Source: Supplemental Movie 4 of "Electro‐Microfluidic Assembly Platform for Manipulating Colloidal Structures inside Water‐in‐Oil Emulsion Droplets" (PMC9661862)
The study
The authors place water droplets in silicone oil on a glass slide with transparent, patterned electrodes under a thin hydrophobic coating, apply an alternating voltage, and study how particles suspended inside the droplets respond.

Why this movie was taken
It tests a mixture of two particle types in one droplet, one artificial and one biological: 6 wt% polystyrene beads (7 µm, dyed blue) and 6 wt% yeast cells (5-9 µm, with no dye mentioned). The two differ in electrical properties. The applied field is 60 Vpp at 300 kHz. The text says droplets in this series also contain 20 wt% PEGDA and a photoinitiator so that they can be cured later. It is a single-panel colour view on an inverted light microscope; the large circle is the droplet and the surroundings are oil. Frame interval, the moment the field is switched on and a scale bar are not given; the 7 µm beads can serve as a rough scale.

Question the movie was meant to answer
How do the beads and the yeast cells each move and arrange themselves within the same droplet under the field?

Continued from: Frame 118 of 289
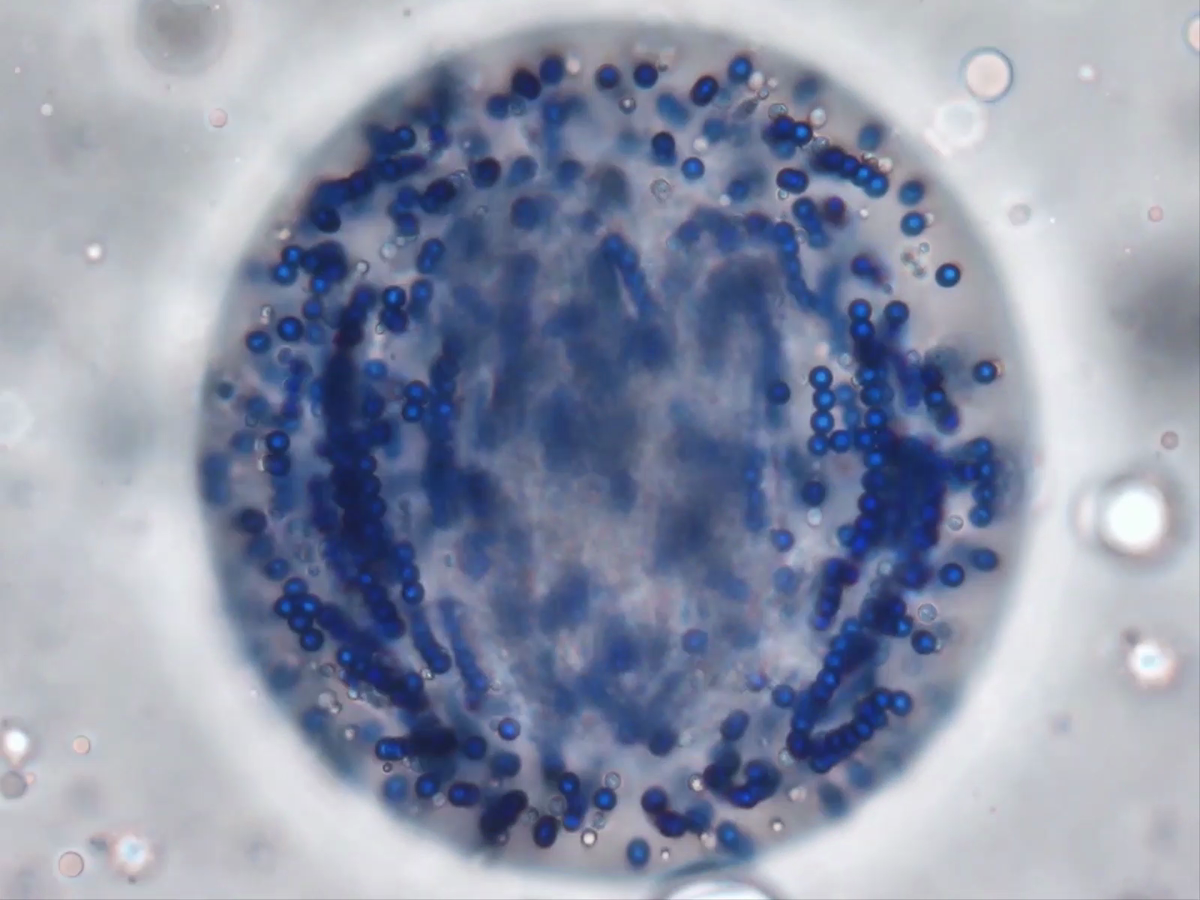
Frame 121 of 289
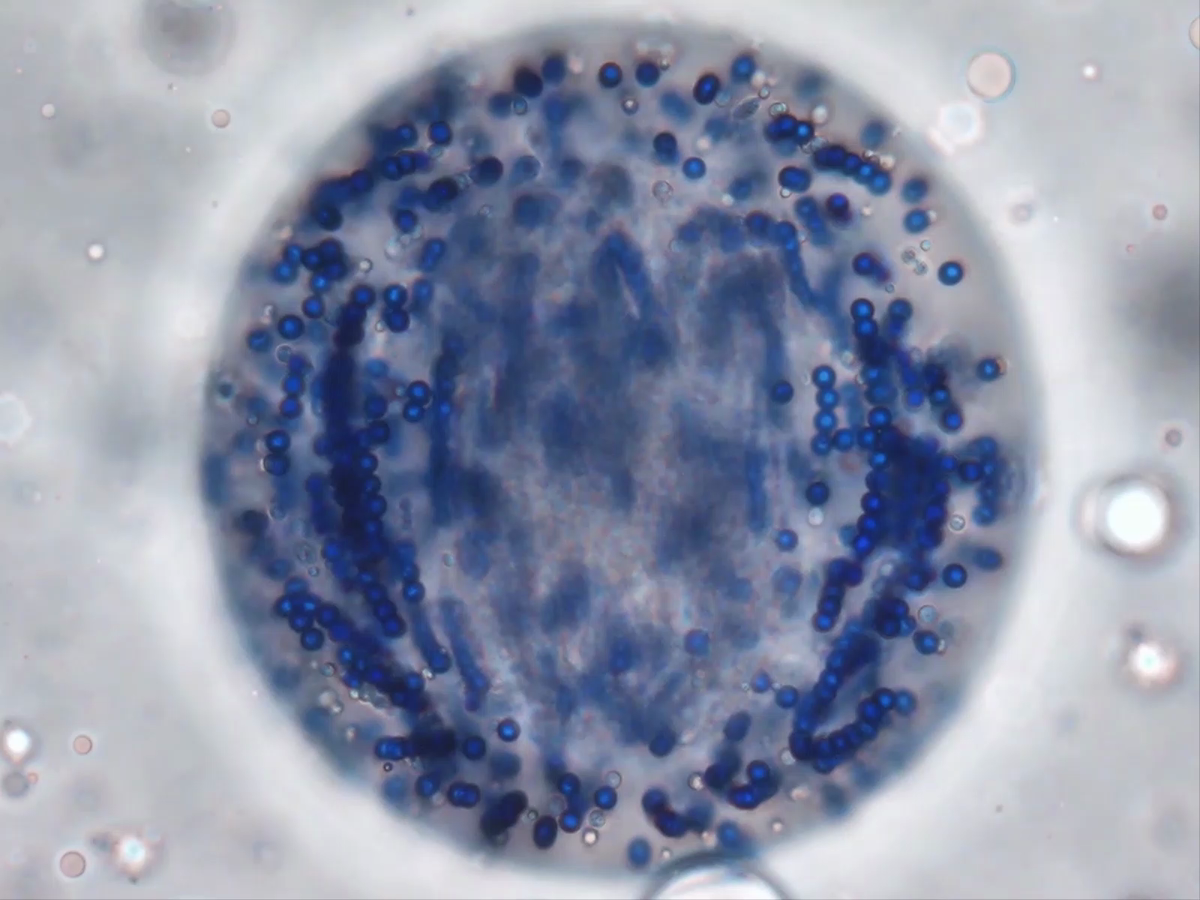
The yeast and beads hold their arrangement over this short interval, with no sorting and no new chain growth. Beyond a small drift shared with the surrounding oil droplets, neighbours keep their spacing. A loose group of clear cells, probably yeast, near the rim on the first-fusion flank keeps its shape and its distance from the adjacent bead. The clear cell below the short inner bead column also stays put. Sharper beads on the opposite flank probably reflect a slight focus change.

Drag and attraction may be nearly balanced by contact and crowding, so any remaining dielectrophoretic migration is too slow to see here. The inner column remains joined to the dense bead mass by beads lying almost at right angles to it. Simple end-to-end dipole attraction along one field direction does not readily explain that link, so adhesion, crowding or a locally curved field may contribute.

The small droplet at the lower rim presses slightly further inward but remains unfused, so an oil film probably still separates the two.

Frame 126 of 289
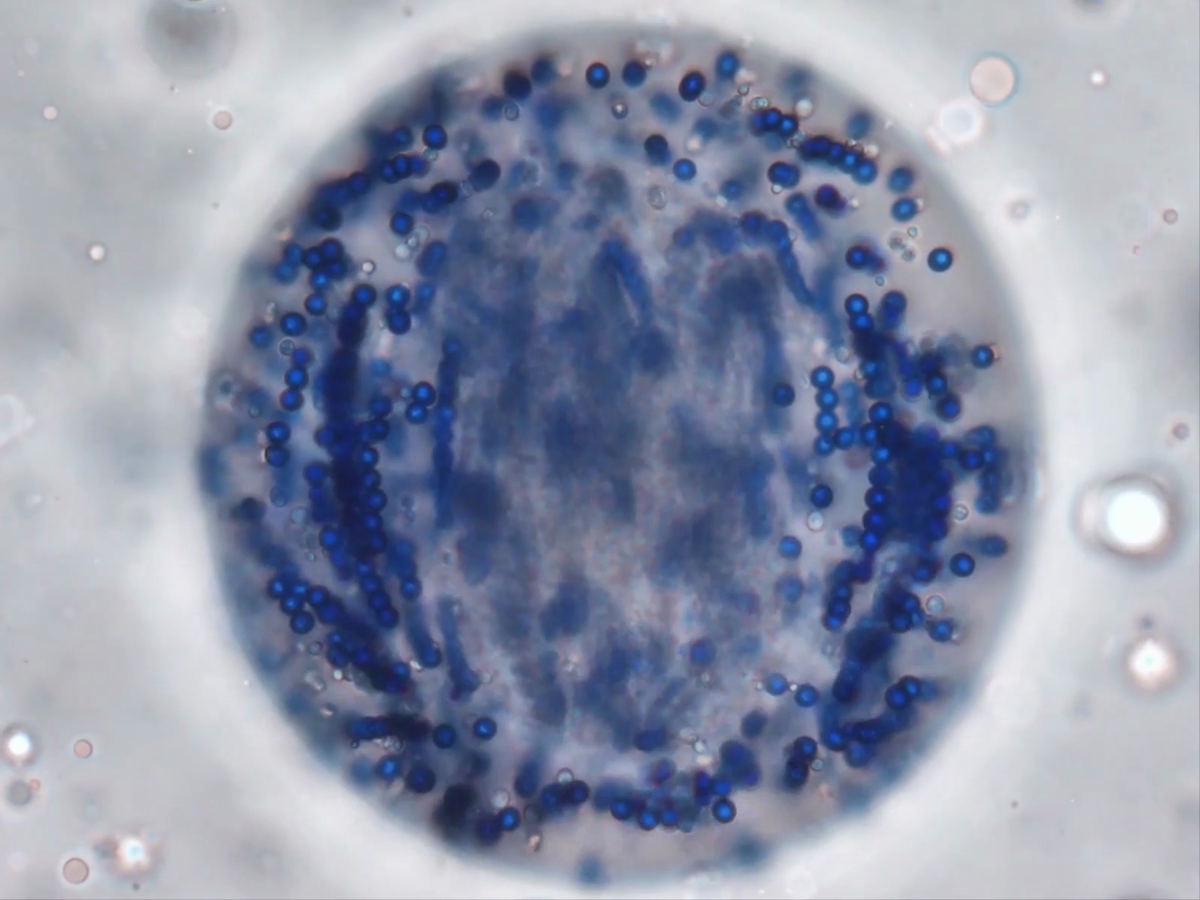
The droplet at the lower rim fuses abruptly with the large one between frames 124 and 125, confirming that only a temporary oil film separated them. Its incoming liquid locally remixes the yeast and beads. It looked nearly clear, so the crowd now near the entry point is probably mostly resident particles, some brought from other depths. Beads there regroup into an uneven row along the lower rim, with a paler strip inward. This row lies across the direction of the flank chains, so flow and crowding explain it better than dipole attraction along one field direction.

The disturbance spreads in two steps. In the first frame, particles near the entry point are pushed aside by up to one and a half bead diameters while the mid-flanks hardly move; in the next, rim particles shift up both flanks, mostly by about half a diameter. The centre stays nearly still. The flank bead bands survive, but the looped rows nearest the entry point are distorted. Clear cells, probably yeast, move with neighbouring beads near the upper rim, while the cell below the inner column stays put. Interfacial relaxation therefore repeats the first fusion's passenger motion, and no electrical sorting emerges.

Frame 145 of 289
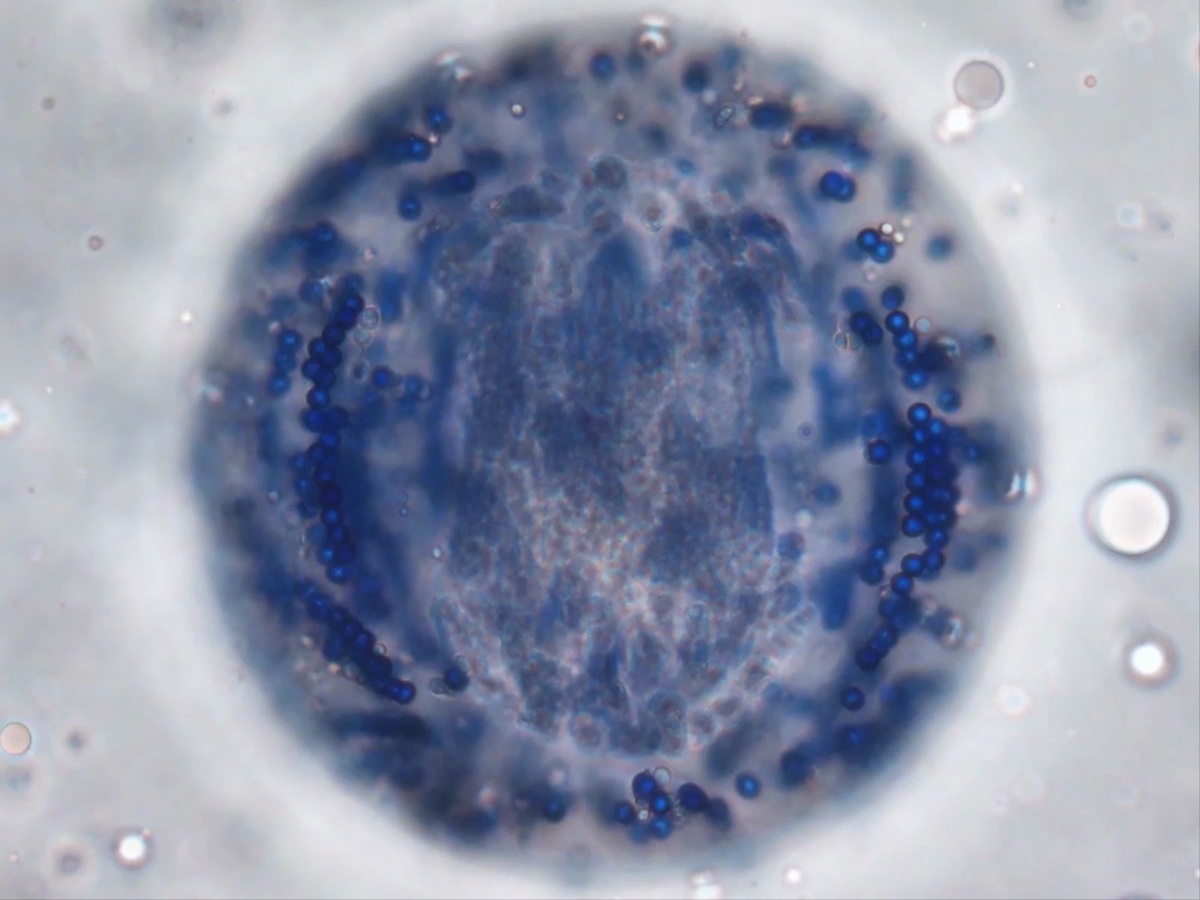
The yeast and beads probably occupy partly separate regions, something the earlier focal plane could not show. Focus shifts gradually to another depth during this interval, while particles that can be followed as they blur keep nearly the same positions, so the new pattern is mainly revealed rather than newly assembled. The pale centre resolves into a dense oval mass of clear, rounded outlines of about cell size, most distinct along its lower edge, probably packed yeast. Sharp beads lie mostly outside it, in a slender touching chain on one flank and a band several beads wide on the other.

Yeast drawn toward one field region and beads toward another would fit this, but settling, fusion flow or the original loading could also contribute, and bead tint over the mass leaves overlap in depth possible. A few clear cells still lie beside flank beads, so separation is incomplete. My earlier "no sorting" readings therefore hold only for the sparse yeast in that plane.

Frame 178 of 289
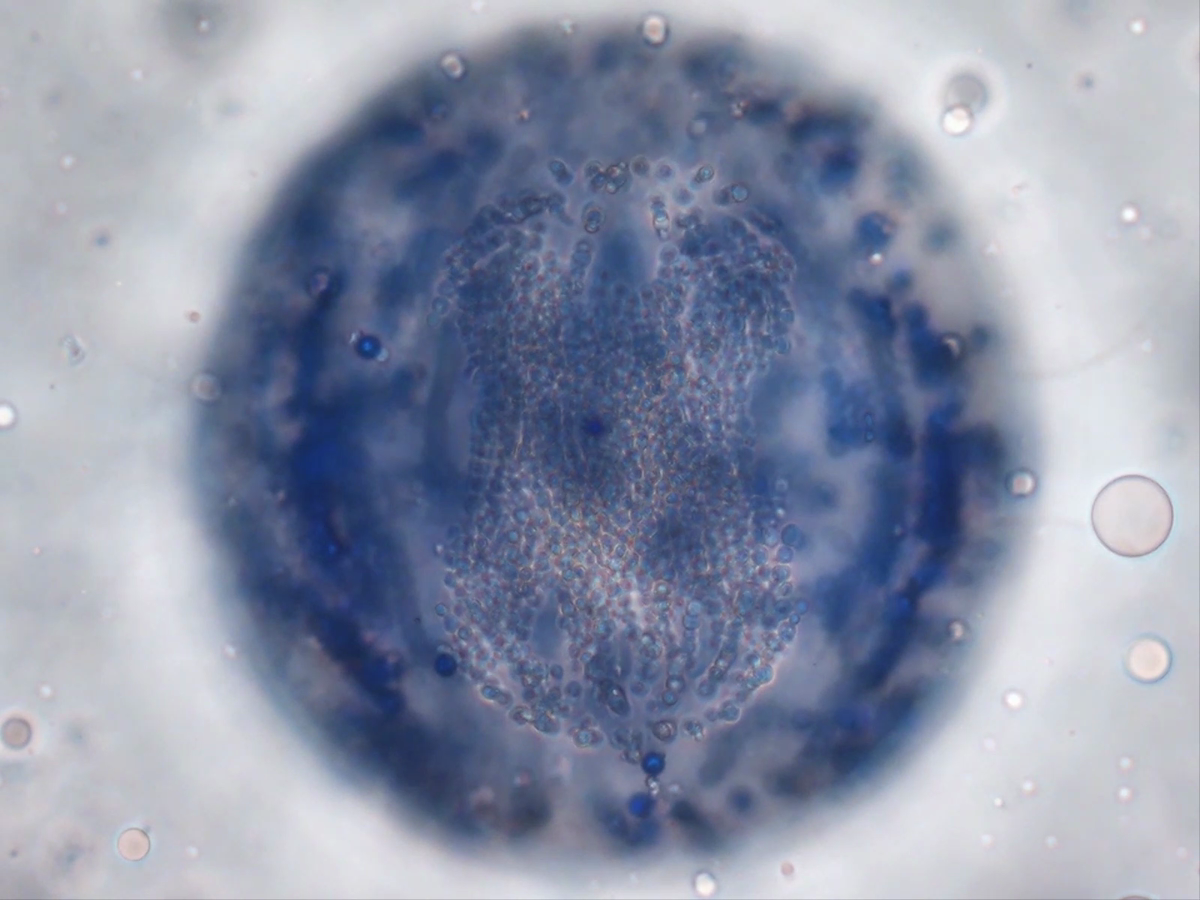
The yeast form a dense, mostly separate population at the droplet's centre, and it is still recruiting cells. As focus moves to their depth and then holds, the oval mass resolves into hundreds of small, clear, rounded cells, while the bead bands blur in place on both flanks. Small stationary droplets in the oil sharpen at the same depth; if these rest on the glass, the yeast lie low, near the electrodes, with the beads mostly above them.

On each flank, a group of about three clear cells leaves the bead chain beside it, travels three to four cell diameters inward and joins the edge of the mass by about frame 165, the last part with focus steady. The blurred bead chains stay behind. Two groups arriving from opposite sides within the same few frames cannot be riding one sideways drift, so this supports yeast being drawn to stronger field, although flow converging near the floor remains possible.

The mass narrows at mid-height, and cells near its lower edge line up in short rows with gaps between, as expected for polarised yeast attracting end to end; my earlier remark that yeast form no rows applied only to the other plane. Yeast are usually slightly denser than polystyrene, so settling could help place them low. A bead over or within the mass, and a flank bead that creeps about one and a half diameters with a clear cell beside it by the end, show incomplete separation.

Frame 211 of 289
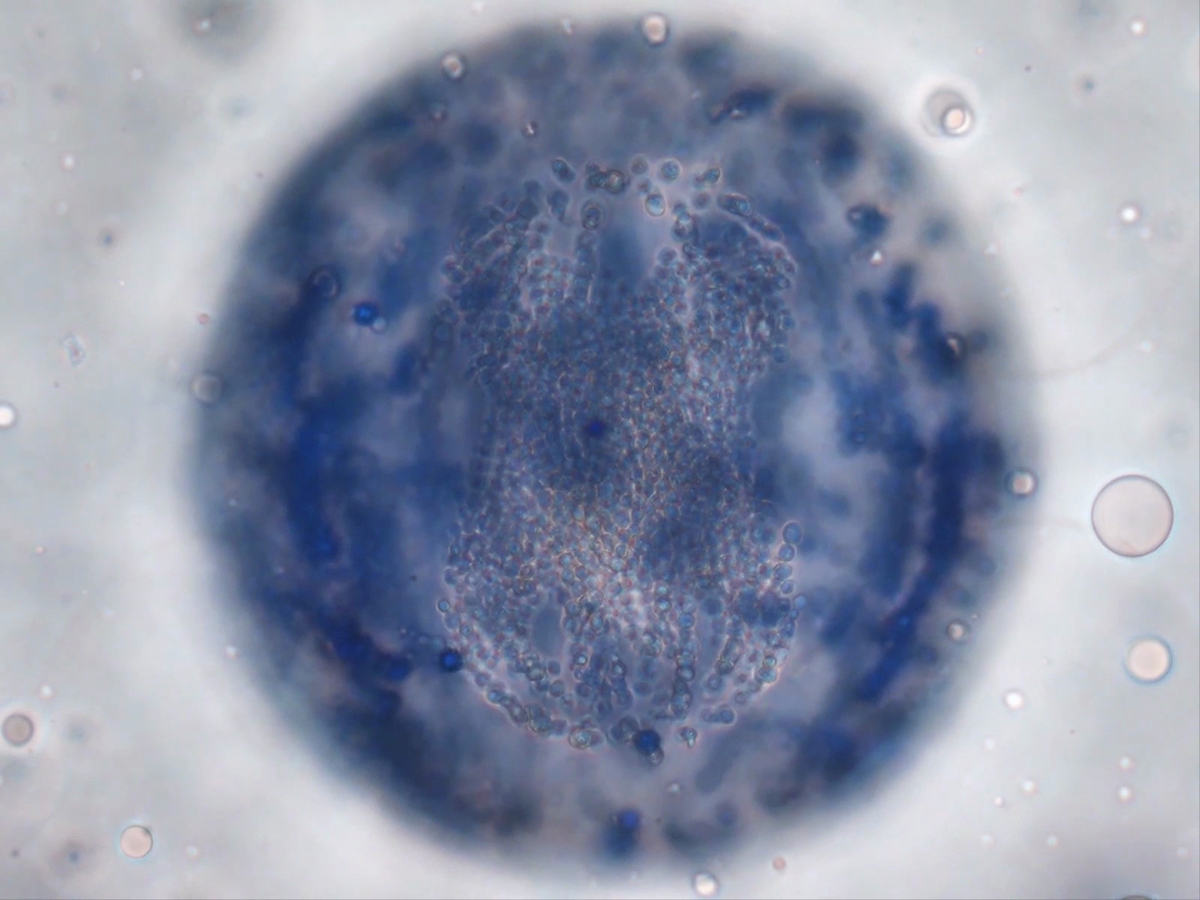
The yeast are tightening their central mass into clearer rows, consistent with polarised cells attracting end to end. At its lower edge, loosely grouped cells now form longer curved strands separated by gaps, and a short row lines up along one side. The stragglers at the lower tip draw in, while the packed centre and its embedded bead barely move, probably held by crowding. Slight focus drift may sharpen some rows.

Just below the mass, one bead with a clear cell, probably yeast, at its side gradually moves up by nearly a diameter to meet the yeast, while the next bead moves toward the rim. Their growing gap argues against simple shared drift. Yeast drawn to stronger field could tow the attached bead while the other is repelled, though depth-dependent flow remains possible. On one flank, another bead-yeast pair travels along the bead band rather than toward the mass, so attachment alone does not set direction. Sorting remains incomplete where beads and yeast adhere or crowd together.

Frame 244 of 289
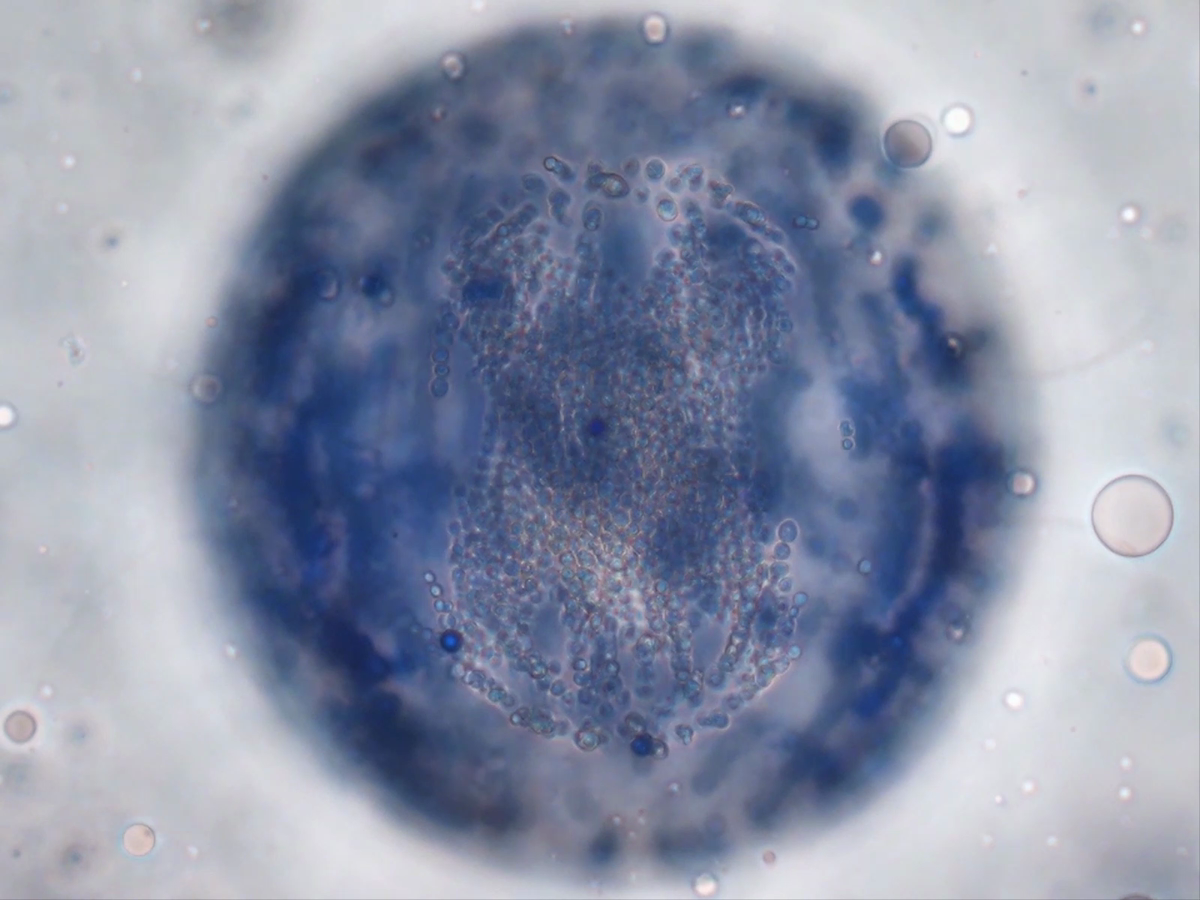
The yeast are still gathering, now by recruiting stragglers to the central mass. A two-cell pair emerges beside a blurred bead on the first-fusion flank and travels about two cell diameters inward, while that bead stays nearly still. A short clear group, probably yeast, also descends from near the upper rim to the top of the mass. Motion from different sides toward the same mass, without the bead following, supports yeast being drawn to stronger field, although depth-dependent flow could still carry them.

Short rows of cells sharpen just outside both sides of the mass, mostly parallel to its edge, as expected for polarised cells attracting end to end. They appear almost in place, so they probably came from another depth or into focus.

The packed core and its embedded bead stay put. A bead at the lower side creeps up about one diameter and lies between yeast strands, while the bead-yeast pair on the opposite flank from the first fusion still moves along that flank. Contact and crowding keep sorting incomplete.

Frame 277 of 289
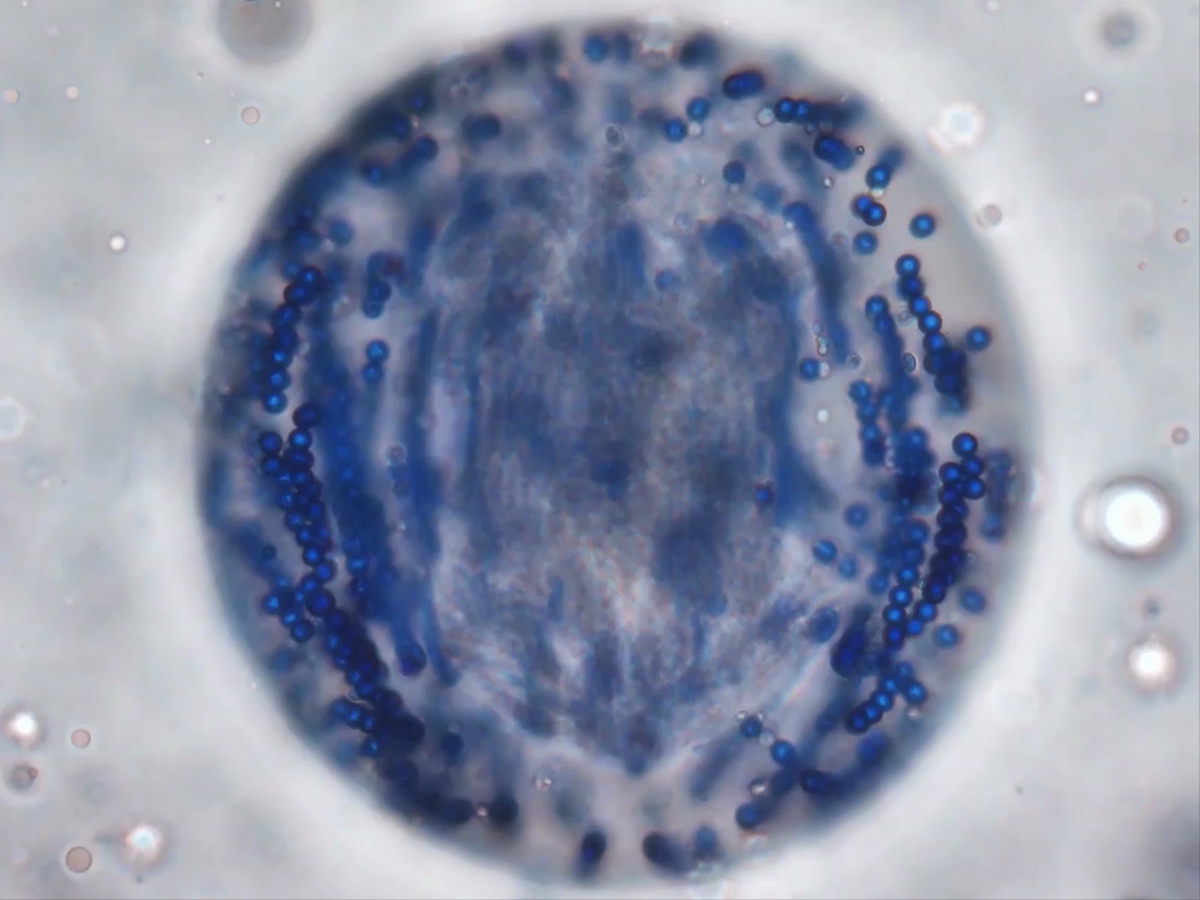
The yeast keep moving inward while the beads hold their chains at the flanks, so the two populations are now largely sorted. While focus stays steady, the two-cell pair that left the upper first-fusion flank moves about two cell diameters further and docks onto the end of an edge row of the mass by about frame 255. Lower on the same flank, a lone clear cell travels nearly two cell diameters toward the mass, and a different, upright pair above it creeps less than one. The bead band behind them barely shifts. This supports yeast being drawn to stronger field, although depth-dependent flow remains possible.

One event runs the other way: a blurred bead pair over the upper part of the mass sharpens and edges inward, so some beads still enter the yeast's depth. A small grey droplet near the upper first-fusion flank approaches and vanishes, most likely by fusing, yet neighbouring particles hardly move, so little stirring follows.

Late in the interval, focus returns to the beads' depth. They form long touching strands along both flanks, with blurred streaks nearer the mass running roughly parallel, and only a few clear cells among them. The strands were mostly revealed, not built now. Dipole attraction probably chains beads and yeast alike, since like-polarised neighbours attract end to end whichever way each type is pushed.

